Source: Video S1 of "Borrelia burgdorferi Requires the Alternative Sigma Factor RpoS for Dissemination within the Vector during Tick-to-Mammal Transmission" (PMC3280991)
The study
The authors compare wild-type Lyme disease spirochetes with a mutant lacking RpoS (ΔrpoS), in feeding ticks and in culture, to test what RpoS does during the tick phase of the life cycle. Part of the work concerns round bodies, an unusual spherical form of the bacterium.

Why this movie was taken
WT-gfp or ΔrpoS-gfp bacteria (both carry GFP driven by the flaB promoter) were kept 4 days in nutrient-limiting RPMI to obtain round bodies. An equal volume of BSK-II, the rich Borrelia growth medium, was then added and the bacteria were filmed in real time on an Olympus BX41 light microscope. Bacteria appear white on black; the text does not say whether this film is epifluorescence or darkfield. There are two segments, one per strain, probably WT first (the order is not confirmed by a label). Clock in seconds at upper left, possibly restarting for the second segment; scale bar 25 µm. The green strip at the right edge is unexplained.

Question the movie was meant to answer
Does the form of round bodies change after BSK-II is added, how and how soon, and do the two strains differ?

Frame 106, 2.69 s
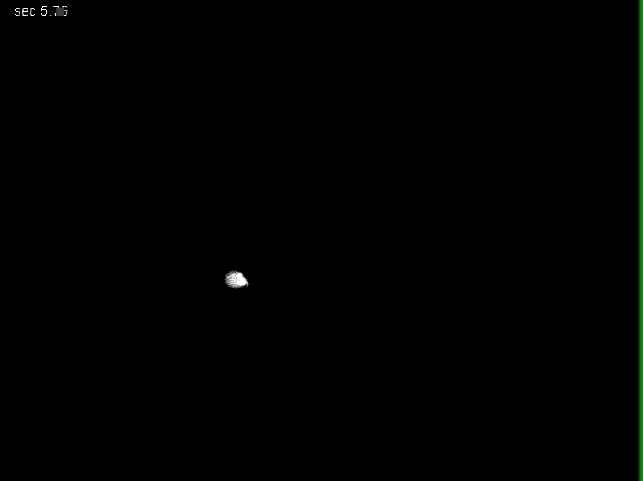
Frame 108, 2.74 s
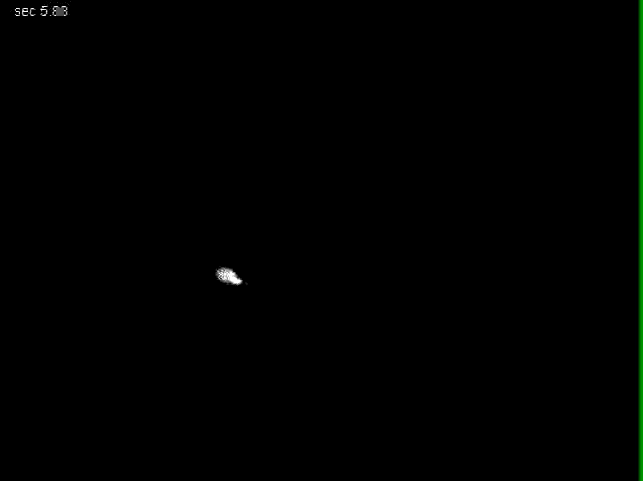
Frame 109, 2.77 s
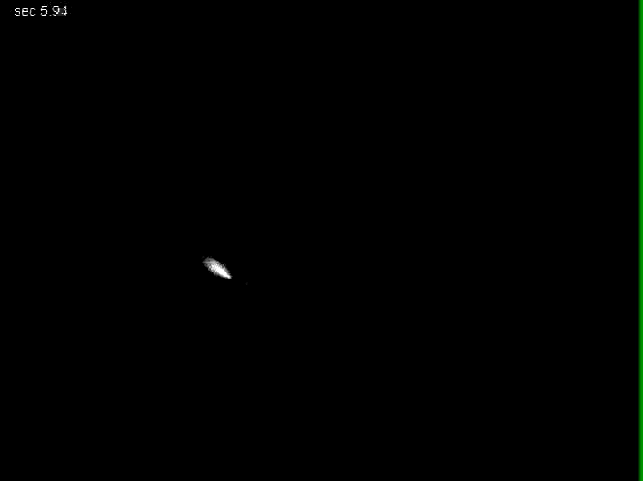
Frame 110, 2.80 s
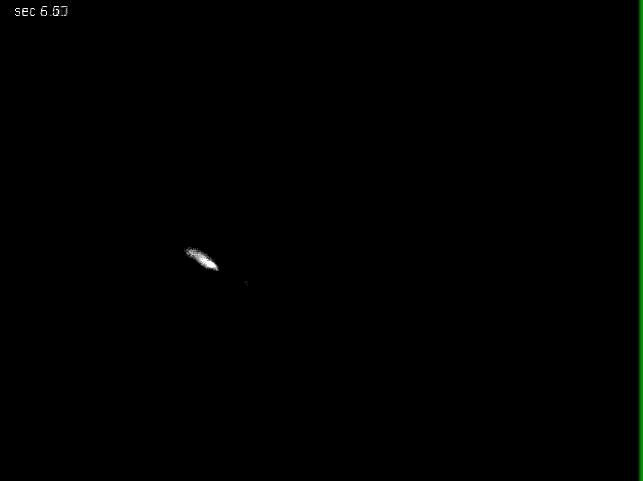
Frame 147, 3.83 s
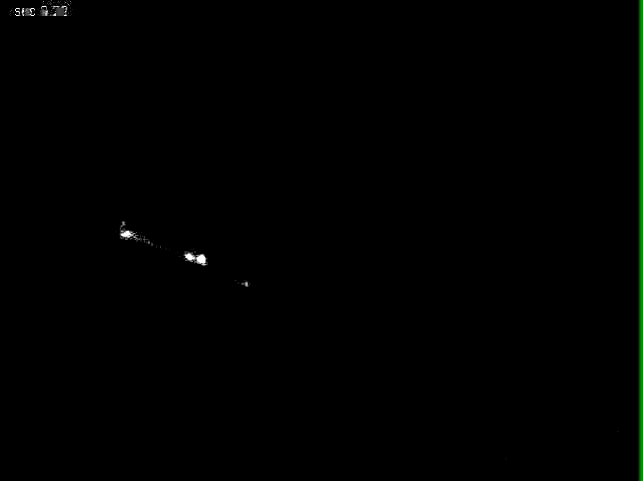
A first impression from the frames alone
Opening pays out in two stages, leaving a stationary bead pair while the rest runs on. Seen: the body first moves away from its fixed tip as one spindle. Its bright material then splits: two beads stop about 16-17 µm from the tip, while a second mass runs on and becomes about 29 µm of thread. The bead pair stays almost fixed to the end of the segment. Established: one spirochete is usually 10-20 µm long. Inference: the first length is about one cell and the second one to two, so the round body may hold cells joined end to end, with the beads at a junction that halts or slows payout. Beads stopping before full extension could also mean a second adhesion site or a stretch still folded.

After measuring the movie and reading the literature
Bead pair in an unfolding Lyme spirochete
In the one wild-type Lyme disease bacterium filmed springing open from a ball, two bright spots come to rest partway along it while the rest runs on; they are probably bright inclusions of the kind the source paper already describes, and nothing shows a junction between two cells.

One wild-type round body is filmed opening, so everything here rests on one event. A faint tip stays where it was while the body leaves as one spindle; the bright material then separates into a trailing pair of beads and a leading mass. The first reader saw this correctly. The near bead stops about 15 µm from the tip and settles at 16.6 µm; the far bead goes from 18 to about 20.5 µm; the front reaches 45.8 µm. Two refinements matter. Both beads creep outward by 1.5-2.5 µm after stopping. And the front slows at that moment, from roughly 100 to roughly 50 µm/s, but does not halt (derived). The pair is no compression ghost: it persists 78 frames and through a sharp picture refresh.

The suggested meaning, a junction between cells joined end to end, is not supported. The intact sphere already has a bright spot at its tip-side margin, and a second, dimmer one that is separately resolved in 75 of 96 frames. They lie about 3 µm apart, near the first bead spacing. A bright trailing edge links them to the spindle at 106-108. The paper says that one or two refractile inclusions were often visible in such round bodies and stayed prominent after elongation, and that 32 of 32 round bodies became a single spirochete each. Marks on a folded thread naturally come to rest once the thread behind them is straight; that is my inference.

The link is not proven. The spots merge at 109-110, and three bright lumps appear at 111, because the leading mass is as saturated as the beads. Both beads might therefore come from one spot, or be tightly folded stretches. The slowing of the front is also not required by passive marks. I put pre-existing bright material at 0.7.

Size remains odd. The cell is about 46 µm long and the sphere about 6 µm wide, whereas Fig. S7A shows wild-type cells up to about 29 µm and spheres near 3.4 µm by eye, and another study gives 20 and 2.8 µm (PMC4339653). An unusually big cell or a wrong scale bar would fit. An undivided cell cannot be excluded without markers.

No second movie exists. Neither of the two remaining mutant cells completes opening before the film ends. No figure that I opened plots bead position or payout. What is left as new is descriptive: where the pair stops, and how the front slows, in one cell.

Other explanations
1. Junction of cells joined end to end (first reader). For: 46 µm length; slowing at the beads. Against: authors' 32 of 32 single spirochetes, though light microscopy would not separate an undivided chain; bright spots pre-exist; no septum or pole marker. By eye, wild-type cells in Fig. S7A reach about 29 µm and round bodies about 3.4 µm, while this sphere measures 6.0-6.3 µm: both length and sphere are large, so an oversized cell or a scale-bar error fits as well. About 0.06.
2. Still-folded or bulging stretches rather than inclusions. For: the leading mass, which does unfold, looked equally bright at 111; beads stay fat. Against: compact spots pre-exist and beads do not unfold by the end of the segment. Not excluded; about 0.25.
3. Second adhesion site. For: near-stationary, front slows. Against: creep of 1.5-2.5 µm. About 0.1 as a contributor, compatible with the others.
4. Compression leftovers. Against: 78 frames and the refresh at 157-158. Below 0.02.
5. Flow from the added medium pulling on a stuck tip. Compatible with all; untested.

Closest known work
PMC3280991 (source; opened, passages): the nearest. Same film, same persisting inclusions, same single-spirochete outcome. Left over: the position of the pair, the slowing of the front and the outward creep, in one cell.
PMC4339653 (opened, passages): round bodies form by expansion of the outer envelope and folding of the protoplasmic cylinder; mean spirochete 20 µm, round body 2.8 µm. No live payout found in passages read.
PMC5387694 (opened, passages): cryo-imaging of round bodies and coiled ends; fixed time points.
PMC11925233 (opened, passages): RPMI starvation gives round bodies, also in Bb914; viability, not unfolding.
PMC6521364 (opened, passages): review, no payout mechanics found. Alban et al. 2000, cited for elongation within seconds, was not read.

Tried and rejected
Following each sphere spot to a bead: not achieved, the spots merge at 109-110 and three lumps emerge at 111; this lowered my probability from 0.85 to 0.7. Stale-block artefact: rejected. Halt of the front at the bead stop: not found, only slowing. Strictly fixed beads: rejected. Repeat in ΔrpoS: 0 of 2 completed, film ends. Brightness comparison: abandoned, saturated. A check missed the cell and was replaced by a check. Other movies: none.

